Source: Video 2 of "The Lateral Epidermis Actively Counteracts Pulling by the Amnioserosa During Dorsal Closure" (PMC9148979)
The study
The authors examine the mechanics of two neighbouring epithelia in living Drosophila embryos, the squamous (flat) amnioserosa on the dorsal side and the columnar lateral epidermis beside it, before and during dorsal closure. They use live imaging, laser cuts and light-induced cell contraction.

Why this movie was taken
It is part of the basic description of unperturbed embryos; no cut or induced contraction is reported for it. The embryo expresses E-Cadherin-GFP, which outlines the cells; contrast is inverted, so the label appears dark. Single panel, a maximum projection of a spinning disc confocal stack. The paper calls the epidermal border facing the amnioserosa the leading edge. The printed clock (hours:minutes) runs from -00:30 to 01:00, with zero at the onset of dorsal closure; 91 frames, so about 1 min apart. Scale bar 10 µm.

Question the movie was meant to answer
What do the lateral epidermal cells and the leading edge do, in shape and position, before and after the onset of dorsal closure, and with what time course?

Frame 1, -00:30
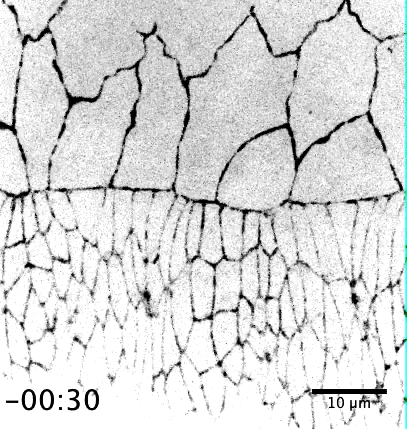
The embryo's dorsal side is covered by the amnioserosa, a sheet of large, flat cells, and each flank by the lateral epidermis, whose tall columnar cells expose only small apical faces. E-Cadherin joins cells within each tissue and across the leading edge, so a pull in one sheet can be passed to the other. In dorsal closure generally, amnioserosa cells pulse, contract and eventually leave the surface, an actomyosin cable forms along the leading edge, and the two epidermal flanks advance until they fuse at the midline. This unperturbed embryo tests when the epidermal cells change shape relative to when the edge moves, which bears on whether they are passively stretched or actively elongate.

Thirty minutes before onset, the two tissues are already sharply distinct: amnioserosa cells are often over 10 µm across, while the dorsal-most epidermal cells are only about 2–3 µm wide. These cells are already elongated along the dorsoventral axis, but their length varies with position, from about 4 to 10 µm. The longest lie dorsal to two dense E-Cadherin patches about 28 µm apart along the anteroposterior axis, probably a segmental repeat; the shortest lie under a small amnioserosa cell between them. The leading edge is gently undulating rather than taut throughout. Some amnioserosa junctions are wavy and others bowed, suggesting uneven tension, though one frame cannot show forces or motion.

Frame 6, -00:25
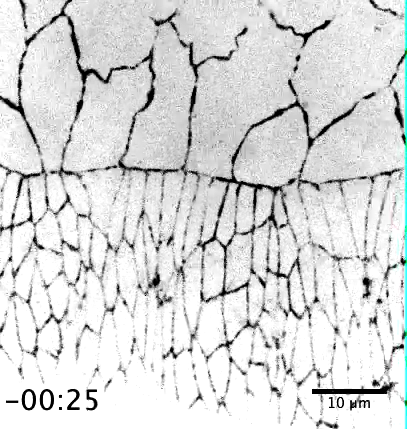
The amnioserosa is already mechanically active 25 minutes before closure begins, but it produces little net change in the epidermis. A small amnioserosa cell on the leading edge changes from minute to minute: its far junction goes from bowed to straight and kinked, then round, then angular again, while its size ends about where it began. Neighbouring junctions buckle and partly straighten. This fits a shifting balance of contractile forces between neighbours, probably the actomyosin pulsing known in this tissue, though myosin is not visible here. Gaps in the most dorsal junctions are more likely junctions leaving the imaged depth than lost adhesion.

The leading edge sits about 3 µm further dorsal, but it moved back and forth on the way, and epidermal cells several rows away moved most of that distance too. This is therefore mainly whole-tissue or embryo movement, not an advance of the edge. The dorsal-most cells keep their neighbours and remain about 8–9 µm long, so any lengthening is within minute-to-minute variation.

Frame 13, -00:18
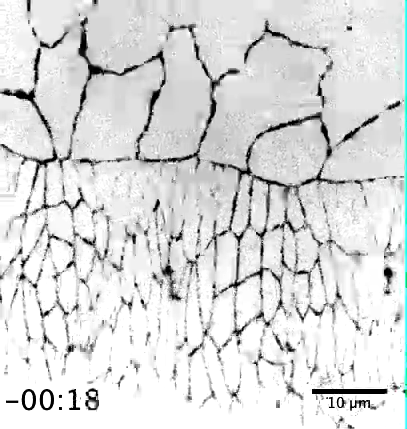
The amnioserosa keeps reshaping its cells from minute to minute, and beneath this cycling the cells on the leading edge lose a little apical area, while the epidermis does not clearly lengthen. Along one cell's dorsal junction a sharp kink deepens, drops out of view, then reappears nearly straight, while its side junction straightens, hooks close to the leading edge and partly straightens again, all within a minute or two each time. Slack junctions probably buckle when a neighbour contracts and are pulled out again when the load shifts. Averaged over neighbouring minutes, the four edge cells that can be outlined nevertheless end about 5–15% smaller, including the small cell, which rounds and then flattens. This may be slow contraction, or the sheet curving away from view.

The edge rises about 1–2 µm in places but not beneath the small cell, and epidermal vertices several rows ventral rise about as far. The embryo or tissue is again moving as a whole. Dorsal-most cells that can be followed keep their neighbours and change length by little more than the minute-to-minute variation. The edge is still uneven, bowing into the epidermis under the small cell, so it is not a uniformly taut line. Faded epidermal outlines reflect image compression or depth, not evident junction loss.

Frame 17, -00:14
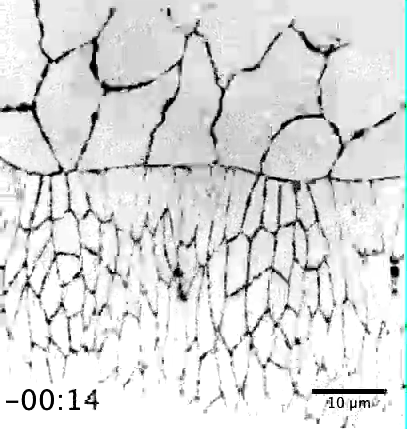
The amnioserosa keeps redistributing apical area between neighbours, with no detectable lengthening in the epidermis. One cell touching the leading edge broadens by about 2 µm at mid-height, while the next cell along loses roughly 1 µm of dorsoventral height. Their junctions change with them: the neighbour's kinked dorsal junction becomes a smooth curve in the last minute, just as a side junction that had been pulled fairly straight turns wavy. The small cell on the edge becomes more domed at little change in size. This suggests some junctions take up load as others go slack, probably through unsynchronised actomyosin contractions.

The leading edge shifts 1–2 µm ventrally on one side but stays level or rises slightly under the small cell, where its bow becomes shallower. Nearby epidermal vertices follow the same uneven pattern, so tilting of the tissue probably explains much of this flattening, rather than cable tightening alone. Dorsal-most cells remain about 6 µm long on one side and 8 µm on the other, with their neighbours retained.

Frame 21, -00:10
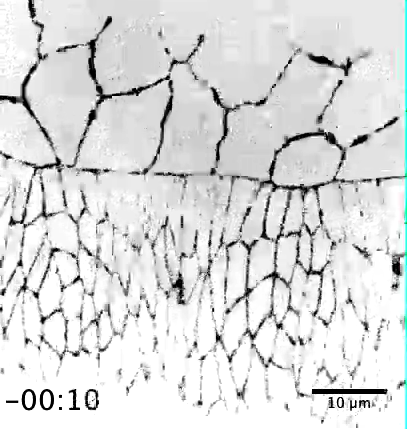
The amnioserosa now shows a coordinated change, with several neighbours at the leading edge losing height together, while the dorsal-most epidermal cells keep their length. A junction between two of these amnioserosa cells pulls out nearly straight for about three minutes. Within the last minute it shortens from about 11 to 8–9 µm and buckles, as the dorsal tip beside it drops and blunts. This probably reflects a contraction, or a release of pull from further dorsally, that leaves the junction slack. The small cell alternates between a peaked and a rounded outline, but beneath that alternation its area falls steadily, by about a quarter, and it ends about 1.5 µm flatter. Because this adds to a smaller loss since -00:25 and has not reversed, it looks more like progressive shrinkage than a pulse. A more distant cell broadens by about 1 µm, and the other edge cells lose under 10%, which is within their pulsing.

The leading edge moves about 1 µm ventrally at the centre and dorsally at one flank, and epidermal vertices shift in the same directions. Its straighter course therefore cannot be credited to cable tension alone, and it has not advanced.

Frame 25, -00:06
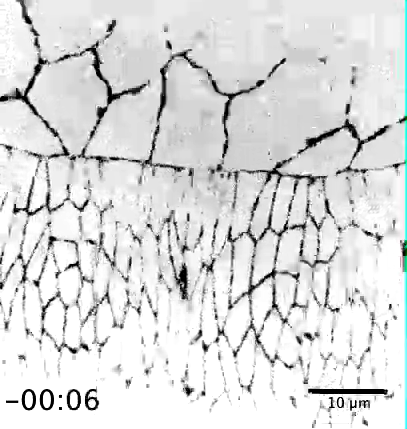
The small amnioserosa cell on the leading edge now makes the largest shape change in the sheet, while the epidermis still shows no clear lengthening. Its domed junction collapses into a slope within about a minute, then straightens over the next three, leaving a wedge with nearly a fifth less apical area. The larger neighbour takes up the space. The remaining high corner sits where another junction joins from further dorsally, so the cell is probably contracting or being squeezed while that junction holds the corner up. The loss continues a decline already under way, so that the cell now has little more than half its area at -00:25. That is too long and too one-sided for an ordinary pulse, since amnioserosa pulses elsewhere last about 1.5–6 minutes (PMC4656187).

A cell further along the edge widens and narrows by about 2 µm between successive minutes, which supports unsynchronised pulsing.

The leading edge rises 1–1.5 µm, and many epidermal vertices rise too, though unevenly. Any lengthening of the dorsal-most cells is within earlier variation, so whole-tissue movement remains the main explanation.

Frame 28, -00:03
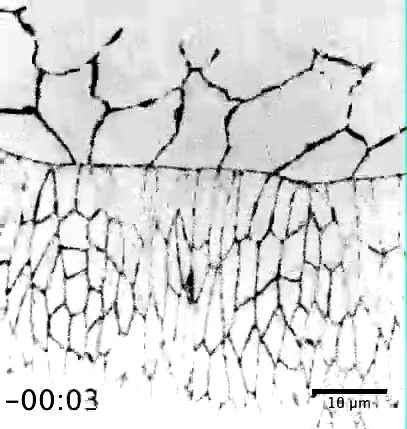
The amnioserosa is still trading apical area between neighbours, now through a contracting cell at the middle of the leading edge. This domed cell narrows by about 2 µm and loses about 1.5 µm of height, while the cell beside it widens by up to 3 µm. Their shared junction bends from nearly straight to strongly kinked within the first minute and stays kinked; the domed cell's other side turns wavy too. This is probably a contraction leaving side junctions slack. Parts of them look thicker, perhaps because the membrane folds or tilts, so that need not mean more E-Cadherin.

Another cell along the edge narrows, partly widens, then narrows again, ending about 2 µm slimmer, as expected of pulsing. The small wedge-shaped cell has not regained its dome, so its change has outlasted several minutes, but it shrinks no further.

Dorsal-most epidermal cells remain about 7–8 µm long, within earlier variation. The leading edge shifts up to 1.5 µm ventrally, and many epidermal vertices move with it, so closure has not visibly begun.

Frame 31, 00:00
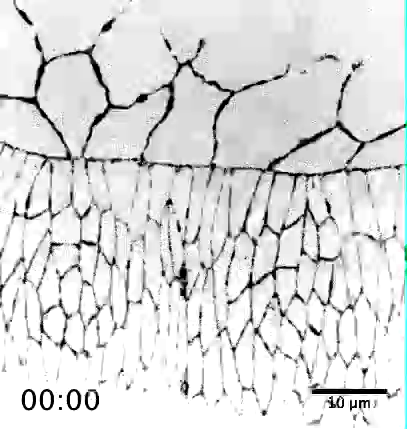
The clock reaches the onset of closure with no visible switch in either tissue, but the amnioserosa has already changed beneath its cycling: its three taller edge cells have lost nearly a third of their projected area since -00:30, and the small wedge almost half. The loss is mainly in dorsoventral height, with contacts along the edge largely kept. This suggests net shortening before onset, although a curving or rolling sheet would also look foreshortened.

In this interval the clearest event is another rapid rebalancing of tension. In the cell that tapers to a 2 µm foot on the leading edge, a stepped side junction stays kinked for two minutes, then straightens within the last, as the sagging dorsal junction bows outward. Slack membrane is probably being pulled taut by its neighbours or by its own cortex. The domed cell regains about 1 µm of height but stays narrow, a partial reversal. The small wedge keeps its reduced area.

The leading edge rises up to about 1 µm, mostly in the last minute, and many epidermal vertices rise with it. It is now straighter than at -00:30, having lost much of its bow under the wedge. Dorsal-most cells gain at most half a micron. Onset therefore looks gradual, and sustained advance is not yet distinguishable from tissue movement.

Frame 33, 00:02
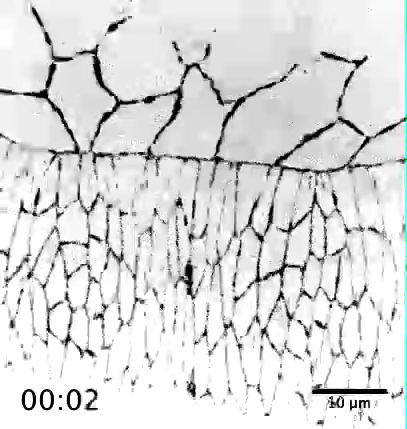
The amnioserosa is still cycling area between neighbours two minutes into closure, and the epidermis has not answered with stretch. In the first minute the domed cell at the middle of the leading edge widens dorsally by about 1 µm and its shared side junction crumples into a zigzag. In the next minute the junction's dorsal end swings back and down and the junction pulls nearly straight, leaving the domed cell about 1 µm shorter and narrower than at onset while its neighbour gains the space. Load probably passed from one cell to the other as they contracted out of phase. The cell that had rounded by 00:00 becomes angular again, its dorsal junction slack, so that rounding was transient too.

The leading edge rises up to 0.8 µm, less beside the small wedge. The first row of epidermal vertices mostly rises similarly, while some deeper ones lag. Measurable dorsal-most cells stay about 8 µm long, so there is no clear sign yet of epidermal elongation.

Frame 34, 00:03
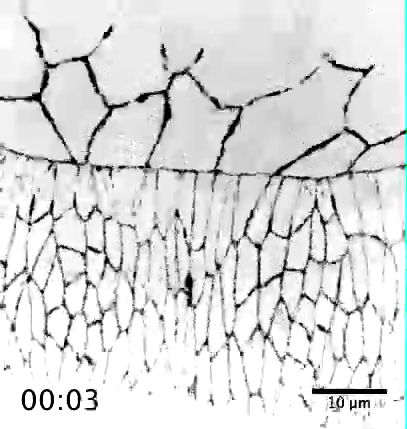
The amnioserosa rebalances again, with the domed cell at the middle of the leading edge recovering area as its neighbour yields. It widens by about 1 µm and gains about half a micron in height, while the adjacent cell narrows dorsally by just under 1 µm and their shared junction takes a new bend near its dorsal end. The cell with the 2 µm foot keeps its width, but its bent side junction pulls nearly straight and its dorsal junction loses most of its step, so slack taken on a minute ago is already removed. This fits load passing between cells that contract out of phase. The small wedge, in contrast, flattens by another half micron, making it the best candidate for lasting constriction.

The leading edge drops about 1.5 µm ventrally, less beneath the wedge, reversing the previous rise. Many epidermal vertices drop 0.6–1.3 µm, and measurable dorsal-most cells are at most half a micron shorter. Tissue movement therefore still outweighs any closure advance.

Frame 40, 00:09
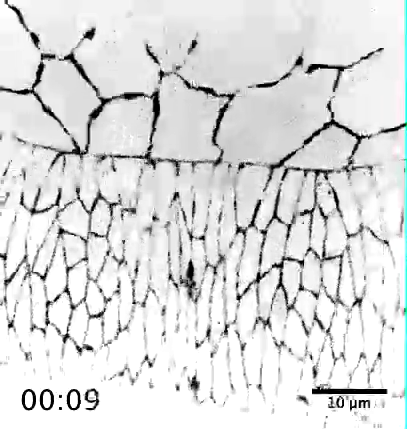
The leading edge only recovers the ground it lost at 00:03, so closure has not yet made a net advance. After lingering, the edge climbs about 1–1.7 µm, mainly between 00:07 and 00:09, and ends close to where it stood at 00:02. The epidermis rises with it by about 1.5 µm, and its dorsal-most cells stay the same length or slightly shorter, so it is carried without detectable stretch. A dense E-Cadherin patch several rows ventral keeps its distance of about 15 µm from the edge. Whole-tissue movement or rolling explains this better than a sustained pull.

The amnioserosa keeps cycling. Its edge cells are up to about 1 µm shorter than at the 00:03 trough, but only the cell beside the tapered foot is clearly smaller than its recent average. The tapered foot shrinks to well under 1 µm by 00:05–00:07 and stays narrow, as the two neighbours close in on the leading edge. The domed cell's side junction crumples abruptly at 00:06 and stays bent, so slack there is outlasting earlier pulses. The small wedge holds its reduced area, which again sets it apart from the pulsing cells.

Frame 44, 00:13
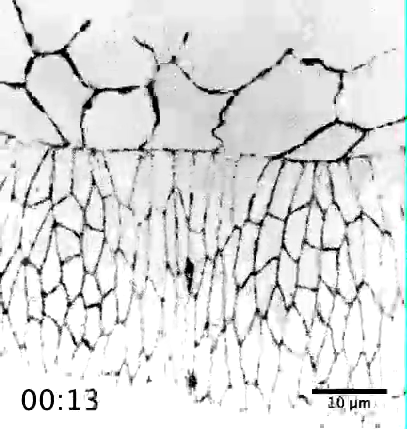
The epidermis shows its first hint of lengthening, while most of the neighbouring amnioserosa moves dorsally with it instead of shortening. The leading edge barely moves until 00:12, then rises about 1.1 µm in a minute, passing the level it reached at 00:02. A dense E-Cadherin patch several rows ventral rises much less, so its distance from the edge grows from about 15 to 16 µm. Some dorsal-most cells gain 0.6–0.9 µm, but those on one flank barely change. One minute cannot distinguish sustained elongation from brief stretch or tissue tilting.

The domed and tapered-foot cells keep the height they had at 00:09. The tapered foot, nearly closed by then, reopens to about 2.5–3 µm, then narrows to 2 µm, so its near loss of edge contact was reversible, probably part of the neighbours' pulsing. The domed cell's side junction crumples into a zigzag as its larger neighbour bows dorsally, probably slackened by uneven contraction. The small wedge loses another 10% or so of its area, strengthening the case for lasting constriction.

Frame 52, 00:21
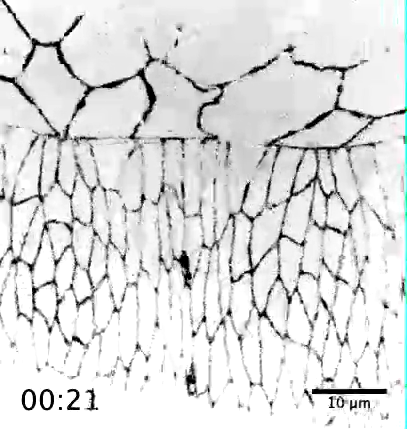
Closure now gains ground as a late step: the leading edge slips back by up to about 0.8 µm, stalls until 00:18, then climbs about 1.7–2.2 µm in three minutes. The epidermis yields in a graded way. A dense E-Cadherin patch several rows ventral rises only about 1 µm and a deeper one stays nearly level, widening its gap from the edge by roughly 1.5 µm. Elongation is therefore probably shared across rows. Dorsal-most cells are uneven; some gain over half a micron while others barely change. Pulling from the amnioserosa and active epidermal elongation both remain possible.

In the amnioserosa, the domed cell and its larger neighbour lose about 1 µm of height. Around 00:17 the cell beside the tapered foot flattens by about 2 µm, then partly recovers. The tapered foot closes again, from 2 to under 1 µm, much as it did at 00:05–00:09, so this contact opens and closes rather than being lost outright. The small wedge stretches along the edge without shrinking further, but regains none of the area it has lost, so its constriction has paused rather than reversed.

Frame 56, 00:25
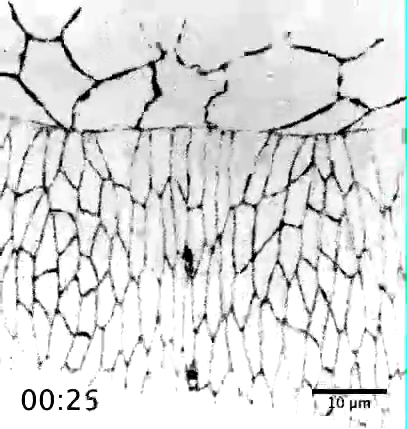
The leading edge rises about 1.1–1.7 µm, roughly half of it as the two tissues move together and half as epidermal stretch. The edge pauses until 00:23, then climbs through the next two minutes. Dorsal amnioserosa vertices mostly follow, so their cells shorten little. Both E-Cadherin patches rise about 0.7–0.8 µm, so the upper patch's gap from the edge grows by about as much, to roughly 17 µm, while the spacing between the patches hardly changes. The stretch therefore lies between the edge and the upper patch. Dorsal-most cells are uneven: some centrally gain 0.3–0.8 µm, while several beneath the small wedge gain nothing. Embryo rolling could contribute to the shared part.

Within the amnioserosa, the domed cell's side junction loses its overhang and partly straightens, and its dorsal junction moves out beyond the edge's rise, restoring about 1 µm of height at that corner. Its slack was therefore reversible, probably as load shifted between neighbours. The tapered-foot cell's dorsal junction lengthens from about 3.3 to 4.5 µm, mainly after 00:23, while its foot stays nearly closed. The wedge loses a little area as its upper border straightens.

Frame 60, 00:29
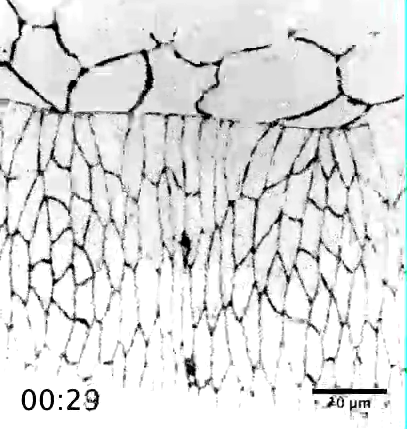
Closure is now advancing unevenly along the edge. After pausing until 00:26, the leading edge climbs about 2 µm in three minutes beneath the tapered-foot cell and its neighbour, but only about 1 µm by the small wedge. Epidermis far ventral also rises roughly 1 µm, so that much is probably whole-tissue movement; the excess suggests real stretch. The upper E-Cadherin patch keeps its distance from the edge, while its gap from the deeper patch widens by nearly 1 µm, so deeper rows are lengthening here. Dorsal-most cells vary: some near the faster-rising edge gain 0.5–1 µm, while several others hold steady.

The amnioserosa shows both brief and net shortening. Beside the tapered foot, one cell's dorsal junction sags abruptly at 00:28, then bows out again within a minute as its kinked side junction becomes a smooth arc, probably a contraction and release. The domed cell and its larger neighbour end about 0.9 µm shorter, reversing the domed cell's recent recovery. The wedge changes little.

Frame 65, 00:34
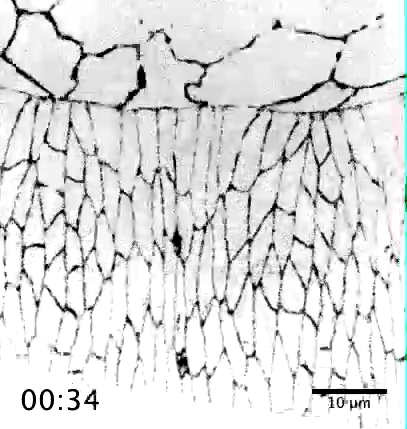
Closure advances in an abrupt late step, and the region by the small wedge catches up. There the leading edge climbs about 1 µm by 00:31, while elsewhere it stalls until 00:33; all parts that can be followed then rise in the last minute, leaving the wedge side about 2 µm further dorsal.

The epidermis partly stretches and is partly carried. Several dorsal-most cells at the centre and near the wedge gain about 1 µm, while those on the opposite flank barely lengthen. The upper E-Cadherin patch stays level and its gap from the edge grows by roughly 0.7 µm, but the deeper patch rises about 0.8 µm towards it. This reverses the deeper-row lengthening inferred at 00:29, which was probably transient or due to tilt.

In the amnioserosa, the junction between the domed cell and its larger neighbour loses about 2 µm of dorsoventral span and folds into a hook, as its dorsal end drops and the edge rises. The larger cell's far end instead rises with the edge, so shortening is local, probably from uneven contraction.

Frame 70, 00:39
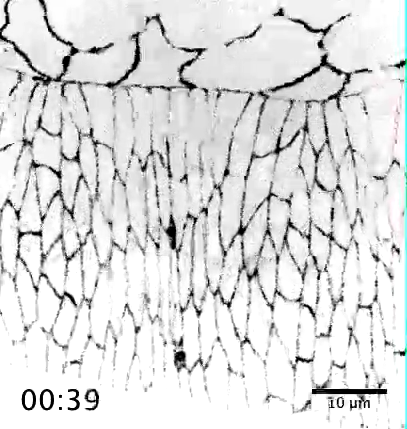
Closure advances more continuously now, and the leading edge outruns the deeper epidermis. After little movement to 00:35, the centre rises fastest by 00:36 and the tapered-foot flank in the last minute. They gain about 2.5–3 µm in all, but the edge beneath the wedge only about 1.7 µm, so it lags again after catching up at 00:34.

The upper E-Cadherin patch rises only about 1 µm, widening its gap from the edge to about 19 µm, while its distance from the deeper patch hardly changes. Stretch is therefore concentrated in the dorsal rows. Some central dorsal-most cells gain 0.6–1 µm; those on the flank are mostly carried, with lengthening a few rows below. Pull and active elongation both remain possible.

The amnioserosa yields unevenly. The cell beside the tapered foot flattens, its side junction shortening by about 2 µm, and the domed cell loses about 1 µm. Their shared junction smooths from a kink into an arc, probably as tension shifts between them. The wedge keeps its height.

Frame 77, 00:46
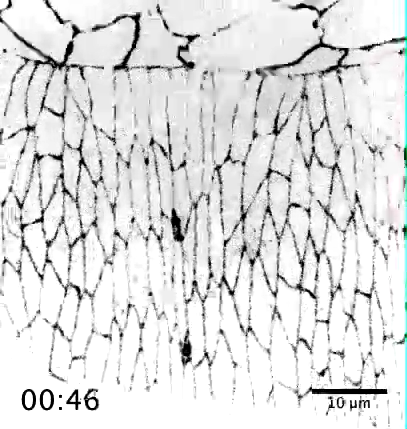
Closure speeds up, and the region beneath the wedge now leads. The leading edge makes a small step by 00:42, stalls to 00:44, then makes most of its gain in two minutes. Overall it rises about 2 µm at the tapered-foot flank, 3 µm centrally and 3.5 µm beneath the wedge, so the edge's bow there becomes shallower. Deep epidermis on the wedge side also rises about 2 µm, so tissue movement or tilt accounts for some of this, though a tightening cable could contribute.

The upper E-Cadherin patch rises under 1 µm, widening its gap from the edge to about 21 µm. Several central dorsal-most cells gain about 1 µm; those beneath the wedge are carried, with lengthening some rows below.

The wedge, which had held its height, loses about 1 µm as its upper border bends down along the edge after 00:44, suggesting contraction or compression. The domed cell's side junction folds into a tighter hook, probably slack, while the dorsal junction of the cell beside the tapered foot bows outward.

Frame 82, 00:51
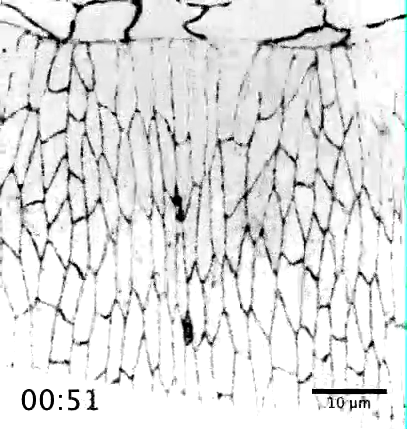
Closure continues without the long stall of earlier steps, but the epidermis is mostly being carried rather than stretched. The leading edge gains ground in every minute, fastest around 00:49–00:50, and ends 3–3.5 µm further dorsal. Both E-Cadherin patches rise about 2.6 µm, so much of this is probably shared tissue movement or rolling. The upper patch's gap from the edge reaches about 22 µm, roughly 1 µm more, with much of that gain appearing by 00:47. Central dorsal-most cells largely keep the length already gained, while some beneath the near end of the wedge add about 1 µm, so stretch has shifted along the edge.

In the amnioserosa, the cell beside the tapered foot flattens progressively at one end, its side junction losing over 1.5 µm as the edge approaches. The wedge thins by another half micron or so, extending its loss since 00:44. The domed cell's hooked junction opens into a simple angle, so that slack was reversible, probably taken up by a shift in neighbours' pull.

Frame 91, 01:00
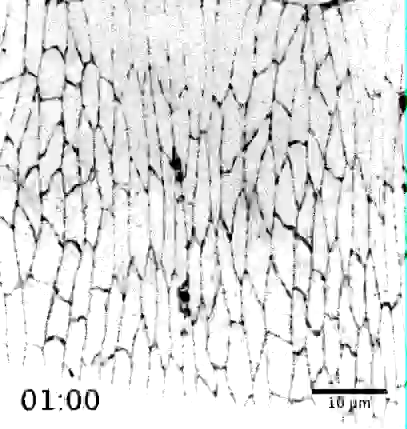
Closure keeps advancing, and by one hour the epidermis is mainly being carried dorsally. The leading edge pauses to 00:52, rises about 2 µm by 00:54, slows to 00:56, then advances again. By 01:00 it has left the field except beneath the wedge, where it is about 5.5 µm further dorsal. The upper E-Cadherin patch rises about 5 µm and the deeper one about 4.3 µm, so modest stretch reaches deeper rows, although rolling may contribute. Dorsal-most cells beneath the wedge gain no clear length; elsewhere their dorsal ends are lost, as is most of the amnioserosa, so its contraction cannot be assessed.

Beneath the former tapered-foot region, a junction between the first two epidermal rows flips from bowing ventrally to bowing dorsally, probably as the balance of tension or pressure shifts. Beneath the wedge, a second-row cell keeps its pointed tip less than 2 µm from the edge, compared with about 4 µm at onset, but does not reach it, so no neighbour exchange is completed.

Over the movie, the epidermis barely lengthens before onset, although the amnioserosa edge cells already shorten then. Afterwards it elongates gradually and unevenly as the edge advances in steps: central dorsal-most cells go from about 8–10 µm at onset to 12–14 µm by 00:54, while some on one flank do not lengthen. This timing fits pulling, but does not exclude active elongation.

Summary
The squamous amnioserosa and columnar epidermis are joined by adhesive junctions at the leading edge, so shape changes in one sheet can load the other. From -00:30 to 00:00, amnioserosa cells traded apical area within minutes, probably through actomyosin pulses, but not without net change: three edge cells lost nearly a third of their projected area and the small wedge-shaped cell almost half, mainly in dorsoventral height. Contraction is likely, though a curving or rolling sheet would also look foreshortened. Meanwhile the edge rose and fell largely with deeper epidermis and became straighter, and dorsal-most cells gained about 1 µm or less. No switch was visible at onset. Until 00:12 the edge only bobbed; net advance and epidermal stretch appear from about 00:13. Advance was stepwise, with stalls before 00:18 and around 00:31–00:33 and 00:40–00:44, and fastest after 00:44. Between 00:09 and 01:00 the edge beneath the wedge rose roughly 22 µm, while a deep epidermal E-Cadherin patch rose about 11 µm. About half was therefore shared movement, perhaps including embryo rolling. The remainder reflects epidermal lengthening, spread unevenly over several rows, as amnioserosa cells flattened further.

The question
The movie answers this partly. Before onset, epidermal cells are already dorsoventrally elongated and barely lengthen, and the edge shows no clear advance beyond tissue movement, but it loses much of its undulation by 00:00. After onset, it moves dorsally without straightening much further. The gap from edge to upper E-Cadherin patch stays near 15 µm at -00:06 and 00:09, reaches about 17 µm by 00:29 and 22 µm by 00:54, so elongation accompanies advance. In the first row, central cells lengthen from about 8–10 to 12–14 µm by 00:54, while some flank cells do not lengthen. By 01:00 most of the edge has left view, limiting the endpoint. The timing fits other work in which amnioserosa contraction drives epidermal elongation (PMC3208594), but without force measurements, pulling, epidermal resistance and active elongation cannot be separated.

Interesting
First, the edge advanced in steps separated by stalls, and its gap from the upper patch also grew in steps, with plateaus near 00:25–00:33 and 00:40–00:44. Rolling alone is therefore a less likely cause; amnioserosa pulses may be ratcheted, or the epidermis may resist and yield. I am moderately sure of the steps, less of the cause. Imaging myosin and both flanks, with a fixed embryonic reference, would help.

Second, the small amnioserosa cell became a wedge: its height fell from about 11 to 4 µm between -00:30 and 00:29, while its edge contact stayed near 10 µm or lengthened slightly. Most of its area was lost before onset, with no lasting recovery. This suggests directional flattening rather than uniform constriction. I am fairly sure of the shape; contraction versus compression is a guess. Myosin imaging and ablating this cell could test it.

Third, first-row length follows a pattern along the body. Two dense E-Cadherin patches sit at one anteroposterior level, their spacing growing from about 15 to 17.5 µm, and another lay about 28 µm away along the body before leaving view, suggesting a segmental repeat. Near the persistent patches, first-row cells were longest at onset and lengthened most; between patches, a second-row cell's tip instead came from about 4 to under 2 µm from the edge. Patch identity is uncertain; an Engrailed marker and z-sections would help.

